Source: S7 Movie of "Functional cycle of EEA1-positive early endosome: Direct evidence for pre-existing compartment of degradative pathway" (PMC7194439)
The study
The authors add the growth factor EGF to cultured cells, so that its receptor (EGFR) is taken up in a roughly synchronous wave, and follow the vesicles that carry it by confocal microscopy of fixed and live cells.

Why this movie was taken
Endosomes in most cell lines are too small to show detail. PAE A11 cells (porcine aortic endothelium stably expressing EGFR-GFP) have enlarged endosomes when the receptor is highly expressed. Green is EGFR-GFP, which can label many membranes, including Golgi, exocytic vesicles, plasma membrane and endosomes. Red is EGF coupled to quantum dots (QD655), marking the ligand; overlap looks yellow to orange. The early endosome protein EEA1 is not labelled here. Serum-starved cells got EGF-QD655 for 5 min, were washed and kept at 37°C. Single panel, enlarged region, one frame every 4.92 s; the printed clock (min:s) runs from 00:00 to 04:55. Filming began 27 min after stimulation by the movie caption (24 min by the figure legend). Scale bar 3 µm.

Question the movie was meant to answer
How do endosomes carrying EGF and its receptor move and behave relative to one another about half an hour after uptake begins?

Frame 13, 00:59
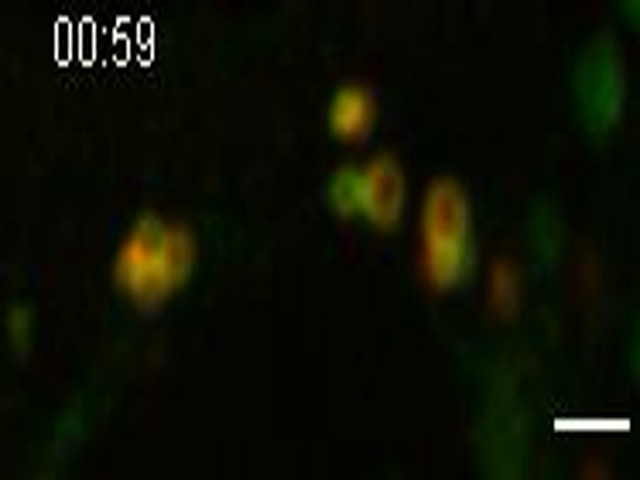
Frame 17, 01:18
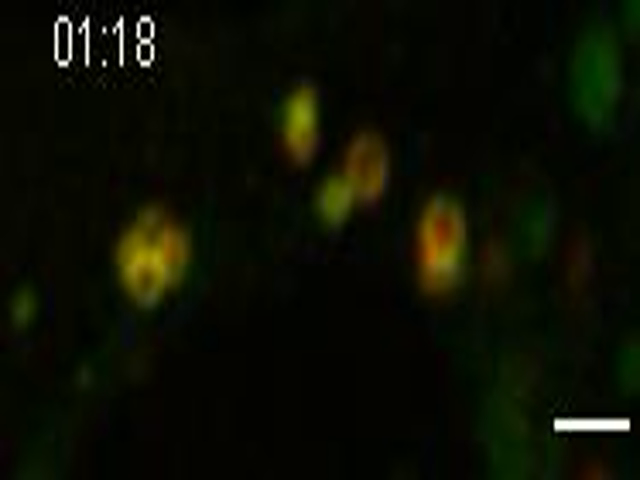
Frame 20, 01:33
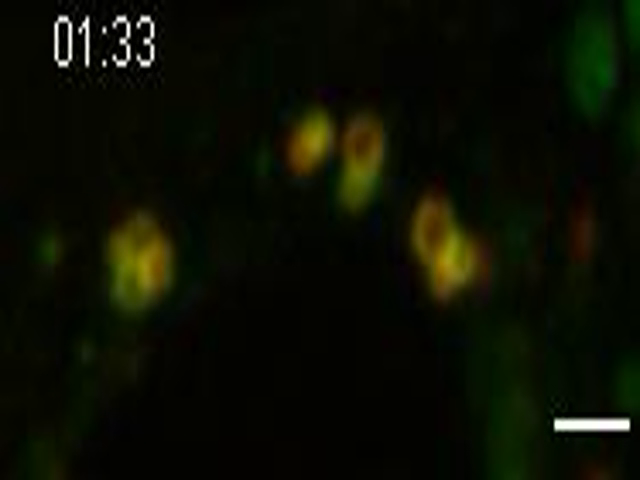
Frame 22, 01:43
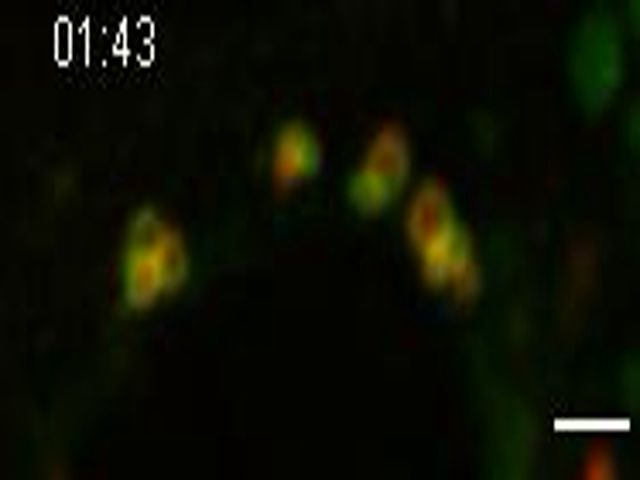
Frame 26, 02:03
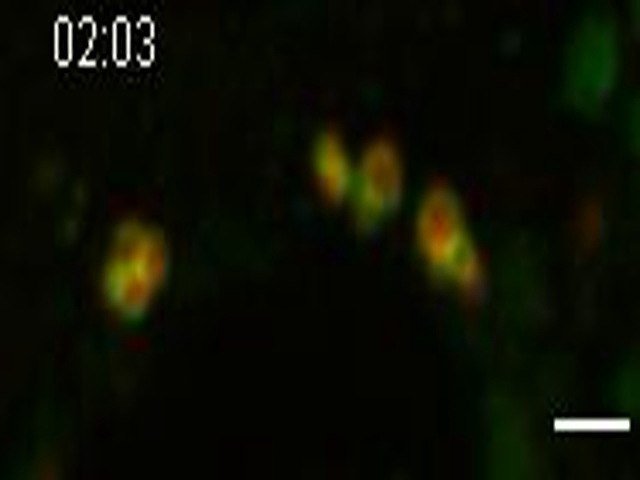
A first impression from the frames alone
Two endosomes stay joined for more than three minutes through pivots and abrupt reversals, with unequal cargo. Frames show the two bodies together from 00:59 to 04:40. They pivot repeatedly, run out and back around 03:31-04:05, and dock on another cluster, while ligand stays mainly in one ring. Other contacts in the same field, such as the freed endosome's, break. Known: early endosomes can tether before fusing. Inference: this bond is stronger than the transient contacts yet does not proceed to full fusion, so tethering may be uncoupled from fusion at this stage. A hemifused or narrow-necked state is also possible.

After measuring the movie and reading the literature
Paired endosomes stay attached without merging
In one movie, two receptor-carrying vesicles stayed side by side for at least three minutes without visibly merging or evening out their contents, the kind of clustering the paper already describes and explains as tethering without fusion.

What this movie cannot test comes first: EEA1 is not labelled, only one plane is seen, and nothing shows whether the two membranes are continuous. The evidence is 1 pair in 1 movie.

About half an hour after EGF, swollen endosomes lie along the nuclear edge. In the centre a ligand-filled ring and a greener, smaller body travel as a couple. From 00:59 to 04:05 no gap opens between them in 39 of 39 frames, while the same measure finds a gap between the partner and a nearby endosome in 28 of 39. They swivel, run upward around 03:31-03:41 and return, and then meet the right-hand cluster, still adjacent by eye to 04:40. Their steps correlate at about 0.8 in a joint fit but only about 0.5 when each body is located separately. That is weaker, yet above all 37 time-shifted controls. The ring is ligand-richer in 39 of 39 frames, including by rim alone, and the partner gains none; the ring itself dips slightly. A lobe may be attached before 00:59, and after 04:40 the partner's fate is unclear.

Is this a special bond? Nothing shows that. The neighbour touches and leaves, but the left cluster also lasts. S5, in the same cells, gives one visible fusion: two endosomes touch, part, touch again and round into one 55-60 s after joining. The S7 couple stays double at least three times longer. But S5 also shows that touching endosomes may part and fuse later, so a few minutes without fusion do not prove a block. In S6 a HeLa aggregate persists and rearranges for the whole movie, with members leaving.

The simplest reading is a flexible EEA1-type tether, supported indirectly by EEA1 at contact sites in fixed cells of this line. A narrow neck or hemifusion remains possible, since receptor domains may stay unmixed within one membrane.

The paper states this already. Fig 7B prints this movie, Fig 6C shows the HeLa counterpart, and the text proposes membranes that tether but no longer fuse, with bonds called weak and flexible. The nearest other work opened concerns kiss-and-run and collisions of early endosomes; bridge fusion and tethered or hourglass late endosomes are more distant. Only the numbers for this pair are new. The observation is sound, the mechanism is untested here, and the 'stronger bond' claim is dropped. The scale bars disagree, so no micrometre values are offered.

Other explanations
1. One compartment with two lobes, narrow neck, hemifusion or arrested fusion (about 22%). For: no gap ever, joint motion, and domains on one endosome are reported not to mix, so unequal cargo does not exclude it. Against: two ring outlines are often seen and the angle varies freely (inference).
2. Slow fission or segregation as in S8 and Fig 6D (about 10%). For: timing, 25-60 min. Against: no completed split seen, ligand stays in the larger ring.
3. Overlap in depth, or both bodies carried on one track or ER contact without a bond (about 6%). For: single plane, and co-motion is weaker when measured independently. Against: no gap in 39 frames and shared reversals.
4. Channel shift or compression explaining the cargo difference (about 2%). Against: the same member stays red-rich through large rotations.

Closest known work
PMC7194439 (source, opened): same movie, same conclusion; lacks only numbers for this pair.
PMC10397212 (opened, passages): light-sheet tracking of APPL1/EEA1 endosomes with kiss-and-run contacts, collisions and fusions; earlier stage, other markers.
PMC8186482 (opened, passages): late endocytic organelles tethered or joined as hourglasses with small pores after VAMP7/8 or CHMP6 loss; supports the narrow-neck rival, but perturbed cells and EM.
PMC11498936 (opened, passages): explosive (20-50 s) versus bridge (90-250 s) fusion of large late endosomes; bridge fusion shrinks one vesicle, not evident here.
PMC3673817 (not opened, abstract seen): ubiquitin-EEA1 chimera gives giant endosomes.
EEA1 mutants that tether without fusing are known here only through the source paper's citation.
Left as new: only the per-pair measurements, no new biology.

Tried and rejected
Shared drift: rejected, neighbour uncorrelated. Circular tracking: tested by locating each body separately; the correlation fell from about 0.8 to about 0.5 but stayed above all 37 time-shifted controls. Hidden gap between the bodies: none in 39 frames, with 28 gaps found for the neighbour. Lumen brightness as cause of the cargo difference: rim-only gives the same. Channel offset: rejected by rotation. Repeated frames: none. Cargo equalising: partner does not rise; the ring's small fall is unconvincing in compressed data. Tracking after frame 51: not done, the pair merges with the right cluster in the mask. Bond strength and um speeds: dropped.

